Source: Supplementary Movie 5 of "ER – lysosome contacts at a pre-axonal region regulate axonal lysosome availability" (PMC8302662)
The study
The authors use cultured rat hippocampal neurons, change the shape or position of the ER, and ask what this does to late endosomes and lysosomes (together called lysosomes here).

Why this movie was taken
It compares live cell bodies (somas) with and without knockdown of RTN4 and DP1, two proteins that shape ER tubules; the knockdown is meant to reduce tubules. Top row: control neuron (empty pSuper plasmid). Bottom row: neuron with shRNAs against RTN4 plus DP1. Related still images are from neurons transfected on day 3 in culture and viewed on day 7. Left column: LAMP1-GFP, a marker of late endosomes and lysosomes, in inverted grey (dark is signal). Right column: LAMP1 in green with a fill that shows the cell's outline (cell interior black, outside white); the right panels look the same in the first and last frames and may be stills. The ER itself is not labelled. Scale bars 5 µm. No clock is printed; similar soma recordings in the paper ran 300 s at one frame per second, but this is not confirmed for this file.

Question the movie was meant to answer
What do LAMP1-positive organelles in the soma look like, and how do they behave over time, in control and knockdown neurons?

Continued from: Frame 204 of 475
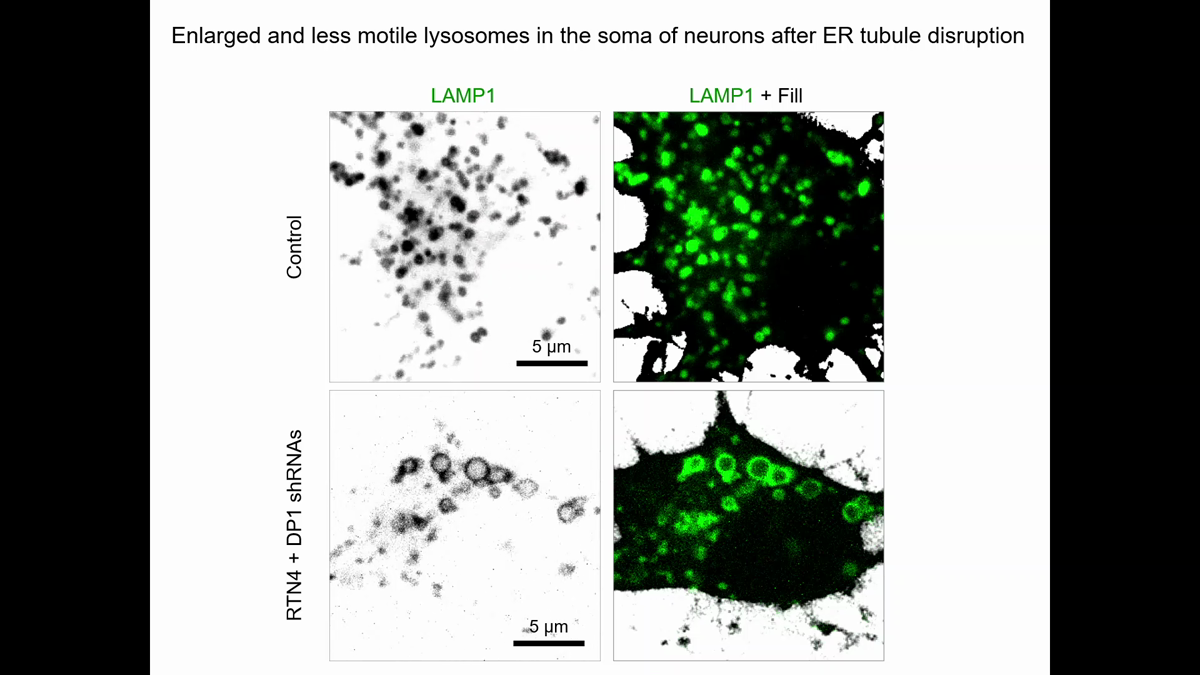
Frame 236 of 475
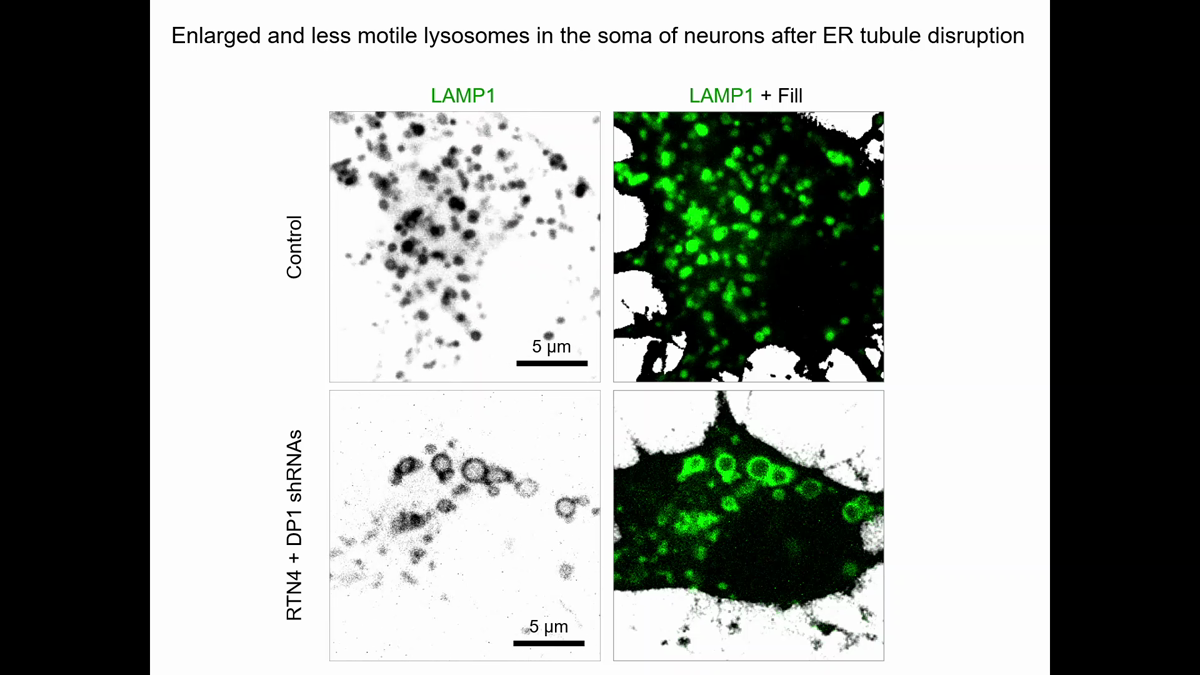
The control soma's long-standing pairing ends. From about a quarter of the way into the interval a gap opens in the doublet. Its smaller member drifts aside by less than 1 µm, then fades, and one round organelle with a paler centre is left on the spot. The open gap argues against fusion, so the partner detached and then moved out of focus. The strongly labelled cluster also stretches into a slanting band about 2 µm long, probably organelles sliding along one another or a shared track, while small lysosomes nearer the sparse lower end regroup into short rows.

In the knockdown neuron, the far ring's two docked organelles travel around it. One creeps a further 30° along the upper rim; the other slides about 80° from the outer side to the underside, and neither lets go. Such rolling around a stationary neighbour needs a contact that holds without being fixed, as with loose tethers, while a motor or cytoplasmic flow moves the small partner. Beside the second ring of the row, a small organelle that had clung to its shoulder separates and stops next to the near-end ring. The swollen rings keep order and size, so movement remains mainly with their small companions.

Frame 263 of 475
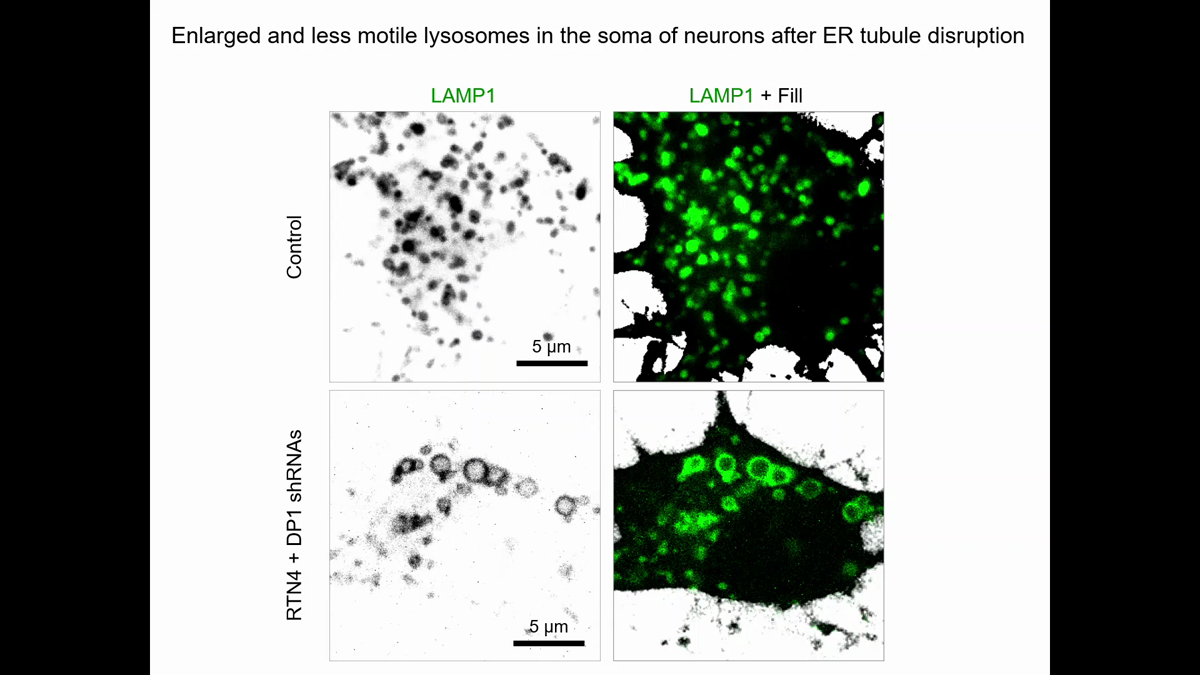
Control lysosomes keep sorting into lines, now also near the cell margin. Beside the upper edge of the soma, small organelles string out toward a darker group that lengthens in the same direction, as if they share a microtubule running under the plasma membrane, although none is labelled. Near the lower tip, the larger lysosome's extension lasts throughout, while the lysosome at its base becomes an elongated, lobed body, probably several organelles packed together. A diffuse strand that stays on one line this long is hard to explain by fast small organelles, and fits a membrane tubule or a stable file on one microtubule. The former doublet's partner does not return, which favours departure over a brief focus change. The strongly labelled cluster keeps its new slant, though its length varies, so it was rearranged rather than stretched for a moment.

In the knockdown neuron, small organelles below the perinuclear clump regroup and one beneath the row lengthens, but the swollen rings keep their order and diameter. The far ring stays round with both small organelles docked where they had come to rest, without visible fusion.

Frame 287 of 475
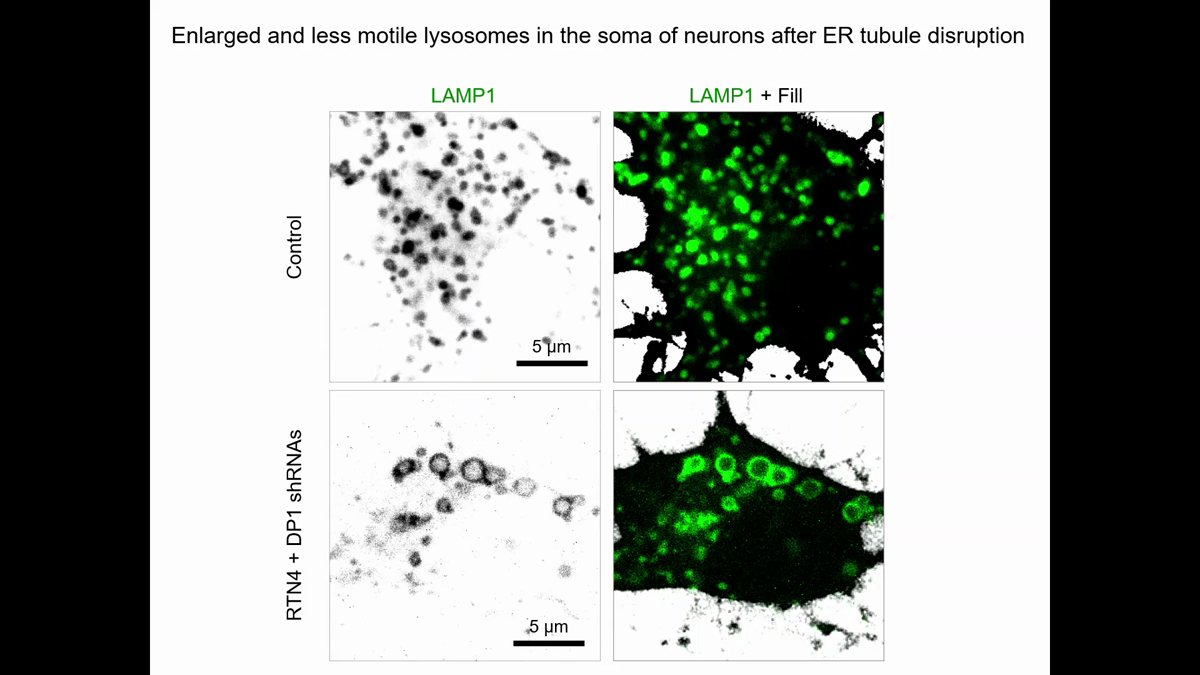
A strongly labelled lysosome joins the most persistent structure in the control soma. It moves under 1 µm to the base of the diffuse LAMP1 extension near the lower tip and settles there late in the interval, round and compact against the elongated body. The two outlines remain distinct, so this is docking; fusion is not resolved. The extension keeps its direction while weakening toward the end, so either a membrane tubule or a stable file of organelles remains possible.

Elsewhere, small lysosomes still exchange partners. The string near the upper cell margin breaks, then returns as a thin, nearly continuous strand running into its darker group, which tapers toward it. On the side of the pool facing the probable nucleus, others form an oblique chain that persists to the end. A small organelle also comes to lie beside the doublet's remaining member, so that spot can regain a neighbour.

In the knockdown neuron, the swollen rings keep their order and size, and the far ring keeps both docked organelles. By the end a very thin LAMP1 strand reaches from its rim toward the pale ring next in the row. It could be a tubule drawn from either ring or a passing small organelle, and no division is seen.

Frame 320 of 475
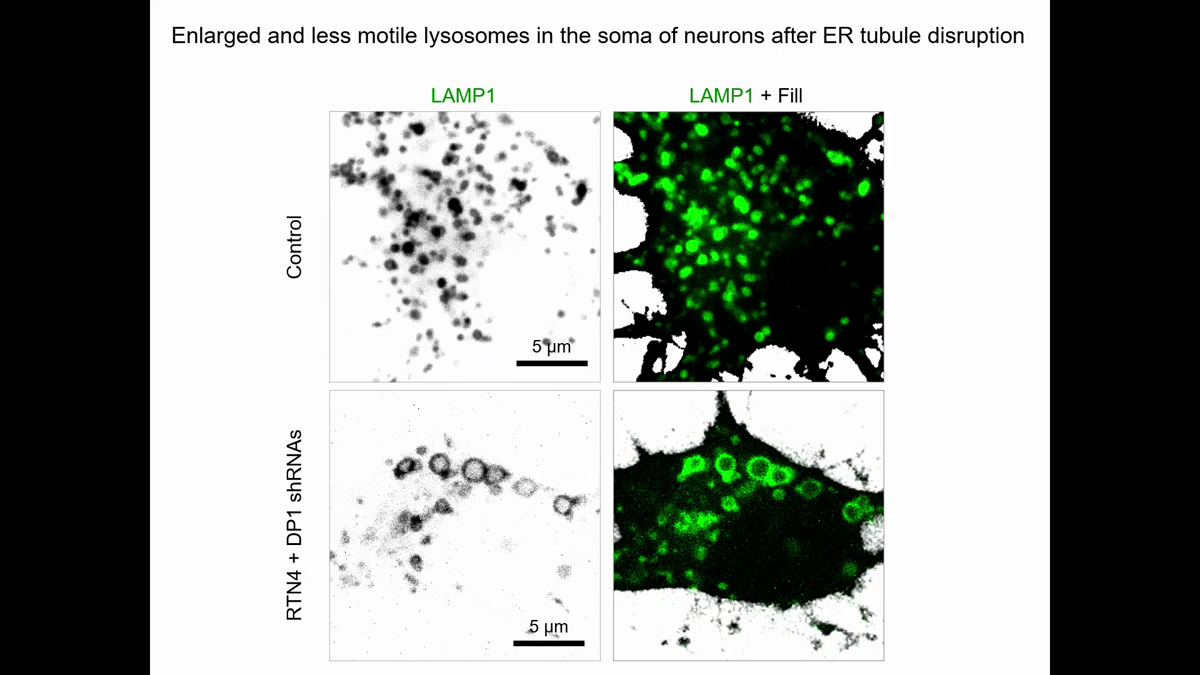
Control lysosomes are dismantling alignments that had lasted long enough to look structural. The diffuse LAMP1 tail near the lower tip weakens gradually, with only a trace left at the end. Early on, a small, strongly labelled organelle runs about 1 µm up to the tail's far end and stops beside a paler one. A tubule retracting and a file of organelles dispersing would both look like this, so its identity stays open. The compact dark lysosome at the tail's base remains docked. Meanwhile the oblique chain facing the probable nucleus loosens, and a compact, strongly labelled group forms near its upper end and stays to the end. Its members probably converged along a shared track, though fusion cannot be excluded. Small organelles at the sparse lower edge also realign.

In the knockdown neuron, the perinuclear clump rearranges and small organelles above the row shift. The ring at the near end of the row shows a clearer lumen, probably through focus or loss of overlapping material. The far ring keeps its docked organelles, while the thin strand beside it fades. The swollen rings still keep their order and nearly their positions, without visible fusion or division.

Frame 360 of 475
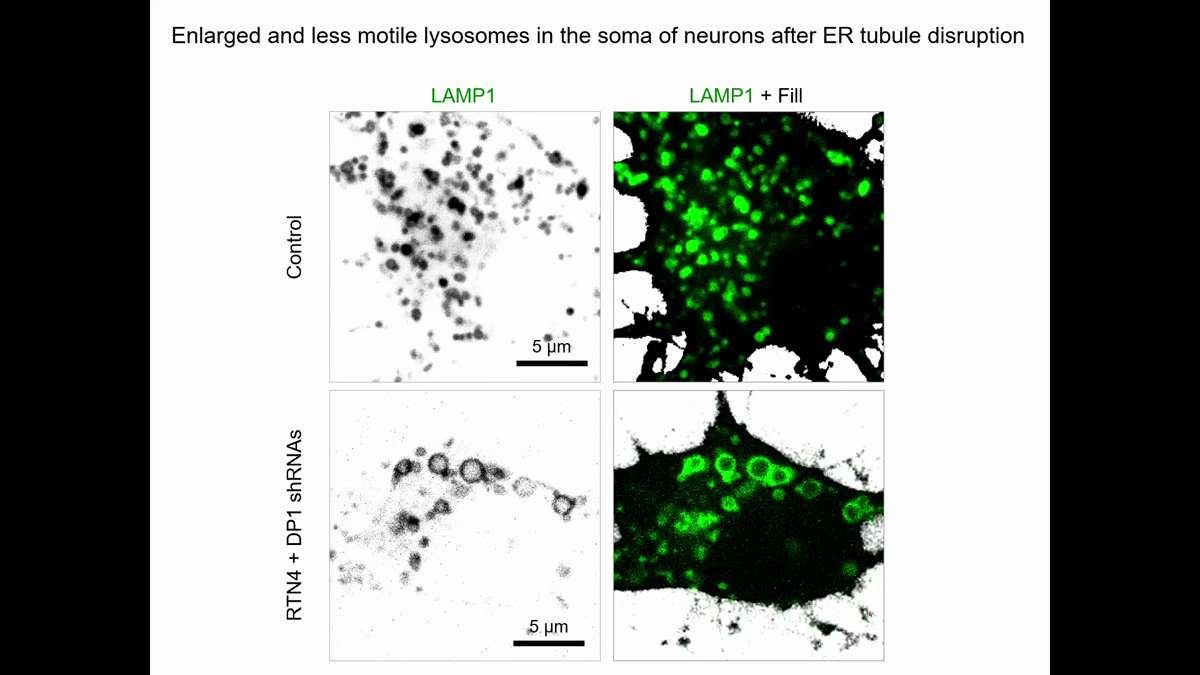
Control lysosomes rebuild linear arrays where earlier ones had dispersed, which suggests that tracks outlast the organelles riding them. Along the upper cell margin, a curved row of separate small organelles at the start becomes, by the end, a long thin LAMP1 streak leading to the same dark group, so a microtubule bundle probably persists there. Near the lower tip, organelles loosen into a diffuse group that ends as a curved cluster, with a short, evenly beaded row beneath it running up to the former doublet's remaining member. The visible beads favour a file of separate organelles over a smooth tubule. Across the probable nucleus, a faint small lysosome becomes compact and strongly labelled by mid-interval and stays so, more likely by entering focus than by gaining LAMP1.

In the knockdown neuron, strongly labelled material caps the far ring early in the interval, then shifts round to its outer side. A thin LAMP1 strand spans the gap to the neighbouring pale ring around the same time and again near the end. Material may be passing along one track between the two rings, or a tubule may join them briefly; neither ring changes size. The ring touching the largest one loses its crisp rim again. The swollen rings keep their order, without resolved fusion or division.

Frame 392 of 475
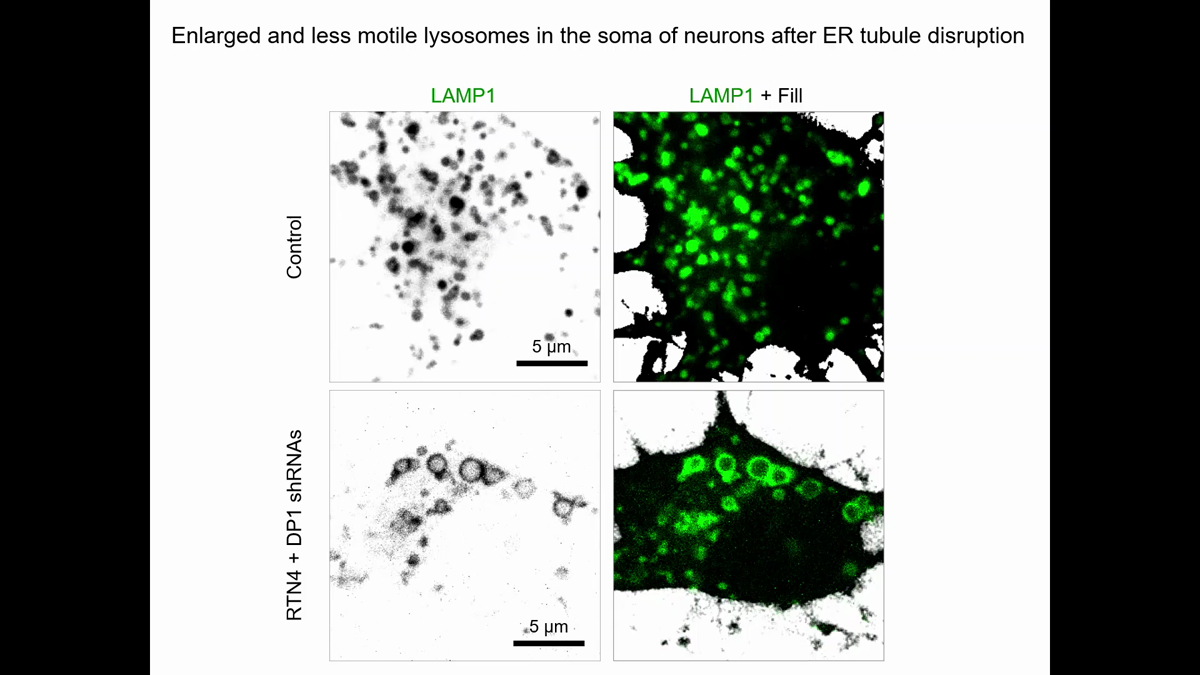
Control lysosomes break up groups that had looked settled, again showing contact without lasting fusion. The strongly labelled group facing the probable nucleus holds through the first part of the interval, then loosens into a file of separate organelles, so its members had most likely converged rather than merged. At the lower tip, the beaded row shortens early into a compact pair, one dark organelle pressed against the former doublet's remaining member. The curved cluster above gives way to a diffuse LAMP1 streak that lasts from about mid-interval. A similar tail occupied this area before, so a local track probably draws out a tubule or a file of organelles there repeatedly; no scission is resolved.

In the knockdown neuron, the thin strand beside the far ring pulls in early to a compact, dark organelle that docks on the rim facing the row and stays. With the two already attached, the ring now carries three small partners and has not grown. Small organelles below the perinuclear clump hold a loose line. The near-end ring's lumen is clearer again, probably through focus. The swollen rings keep their order and size, so their confinement persists while their neighbours move.

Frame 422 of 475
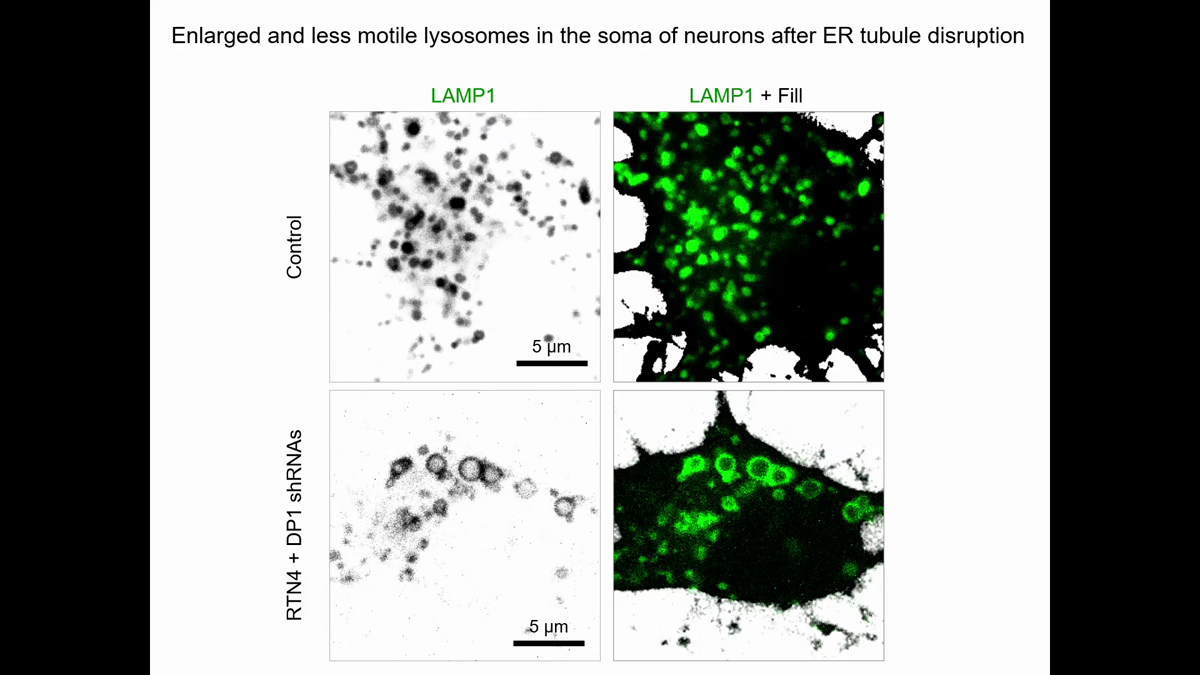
Control lysosomes keep re-forming contacts at the same places. The compact, dark lysosome at the base of the lower-tip streak gains a strongly labelled neighbour pressed against it by the end of the interval. Just below, the diffuse LAMP1 streak sharpens into a curved tail around mid-interval, then blurs and shortens, consistent with a tubule retracting or a file of organelles dispersing; no scission is resolved. Nearer the tip, the former doublet's remaining member keeps its own small neighbour, so it is still a site where partners rest. Across the probable nucleus, the compact lysosome loses about half its signal in a single step late in the interval, and a weak remnant stays close by. Leaving the focal plane explains this most simply, though release of membrane at the cell surface would also be sudden.

In the knockdown neuron, the line below the perinuclear clump rearranges, while the far ring keeps all three small partners; the one facing the row stretches slightly away. The ring touching the largest one regains a crisp rim and clear lumen by the end, again probably through focus. The swollen rings still keep their order and nearly their positions, without visible fusion or division.

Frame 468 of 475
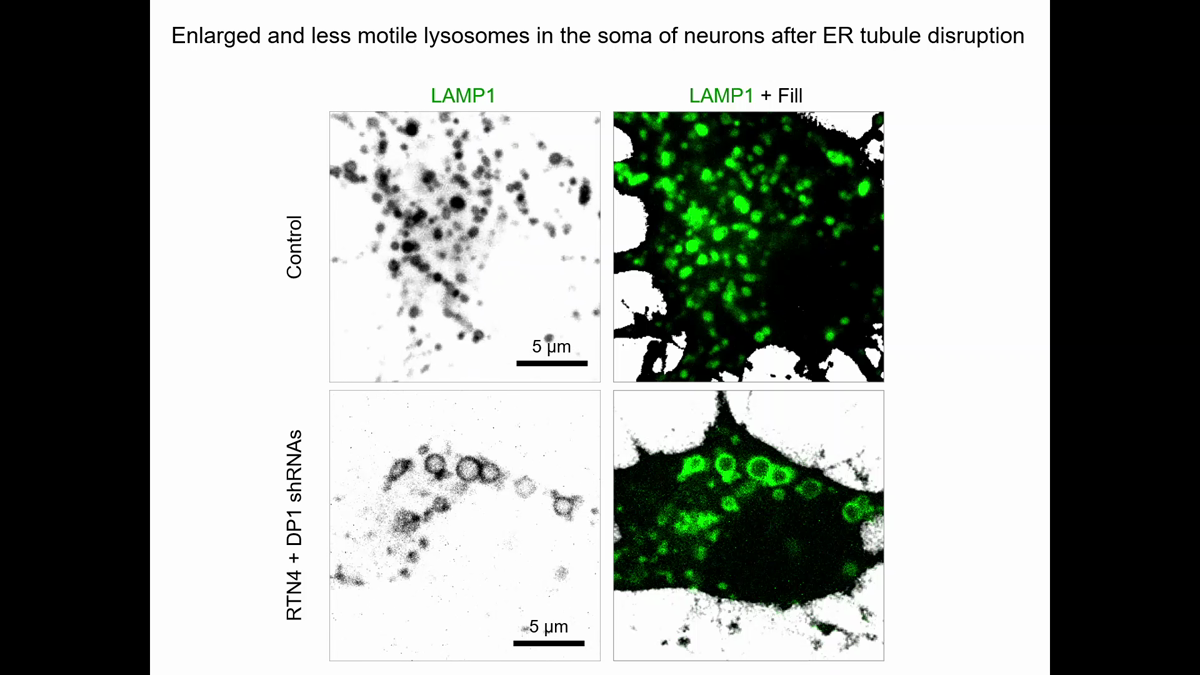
Control lysosomes now assemble the longest array of the recording, probably along a shared microtubule bundle. By mid-interval, organelles at the lower edge of the dense region, including the compact dark lysosome and its new neighbour, fall into an oblique beaded chain. By the end, a diffuse LAMP1 streak continues it to the former doublet's remaining member near the lower tip, roughly 6–7 µm in all. The upper part is clearly separate organelles, while the smooth lower part could be a tubule or an unresolved file. That remaining member had parted from its latest neighbour before the streak reached it, one more reversible contact on an organelle that has hardly moved. Higher up, small organelles line up in another beaded row.

In the knockdown neuron, the ring touching the largest one dims and sharpens again, probably through focus, and small organelles below the clump regroup. The far ring still carries its three small partners and is no larger for it. The swollen rings keep their order and size, with no resolved fusion or division. Over nearly the whole movie, then, this cell shows enlarged lysosomes that barely travel, but not whether lost ER tubules, size or confinement holds them.

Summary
A neuronal soma keeps late endosomes and lysosomes in a pool where most organelles pause while some are moved, probably by motors on microtubules. In the control neuron, about 140–155 small LAMP1 organelles regrouped throughout, while strongly labelled members held still. Rows and tails formed and dispersed: a diffuse strand near the lower tip lasted, with a dip near 169, from about frame 97 to 290, and was nearly gone by 320; a 6–7 µm array stood by 468. One lysosome near the tip stayed on its spot while its partner was swapped near 115–127, lost by 233 and replaced again by 392. No fusion or division was resolved.

In the RTN4 plus DP1 knockdown neuron, with about 60–70 organelles in view, swollen rings 1–2 µm wide were present from frame 1 and kept their order and diameter to 468. Small organelles docked on the far ring and crept around it, most clearly at 204–236. The row shifted by somewhat under 1 µm, but neighbouring organelles shifted similarly, so this was probably cell or stage drift. No clock is printed; the file holds about 300 distinct images, which fits the paper's 300 s, one-per-second recordings without proving it.

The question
The movie answers partly. Control LAMP1 organelles are numerous, mostly 0.5–0.9 µm, and include a mobile minority. Knockdown organelles are fewer; several are enlarged with a clear lumen, and those travel little relative to their neighbours. Frames 1, 89, 204, 320 and 468 show both differences.

With overall drift allowed for, the arrangement of organelles 400 frames apart still correlated at 0.81 in the row of rings, 0.71 among smaller knockdown organelles, and 0.53 in the control pool. Among organelles that could be followed, 7% in control and 3% in knockdown moved over 0.5 µm in 15 images; fast ones escape such tracking. One cell per condition, focus changes and an unlabelled ER leave the cause open: missing tubules, size, tethering or confinement.

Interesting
1. Size alone may not explain the immobility. Rings move least, but smaller knockdown organelles also rearrange less than control ones. In BS-C-1 cells, doubling lysosome diameter lowered diffusion but left motor-driven transport unaffected (PMC3908945). Moderately sure of the pattern, unsure of the cause. Another movie of this study, with ER tubules pulled into the axon, also shows enlarged rings in the soma. Test: enlarge control lysosomes by PIKfyve inhibition, check the ER stays tubular, and compare size-matched tracks.

2. Control arrays recur near the lower tip (frames 97–290, 374–422, 468) and along the upper margin (41–129, 263, 287, 360). Persistent microtubule bundles may guide successive organelles. Fairly sure of the recurrence, unsure of the tracks. Test: image microtubules and ER with LAMP1 at higher speed and resolution, then depolymerise microtubules.

3. The far knockdown ring collects small partners: one from about 89, a second from 153, a third from 374. They stay docked to 468 and slide along the rim, yet the ring does not grow. Thin LAMP1 strands also reach toward the next ring near 287, 334 and 360. Docking without full fusion, brief content exchange or stalled fission could each explain it. Fairly sure of the docking, unsure of the mechanism. Test: fast volumetric imaging with two differently loaded endocytic dyes to detect content mixing, with the ER labelled at contacts.

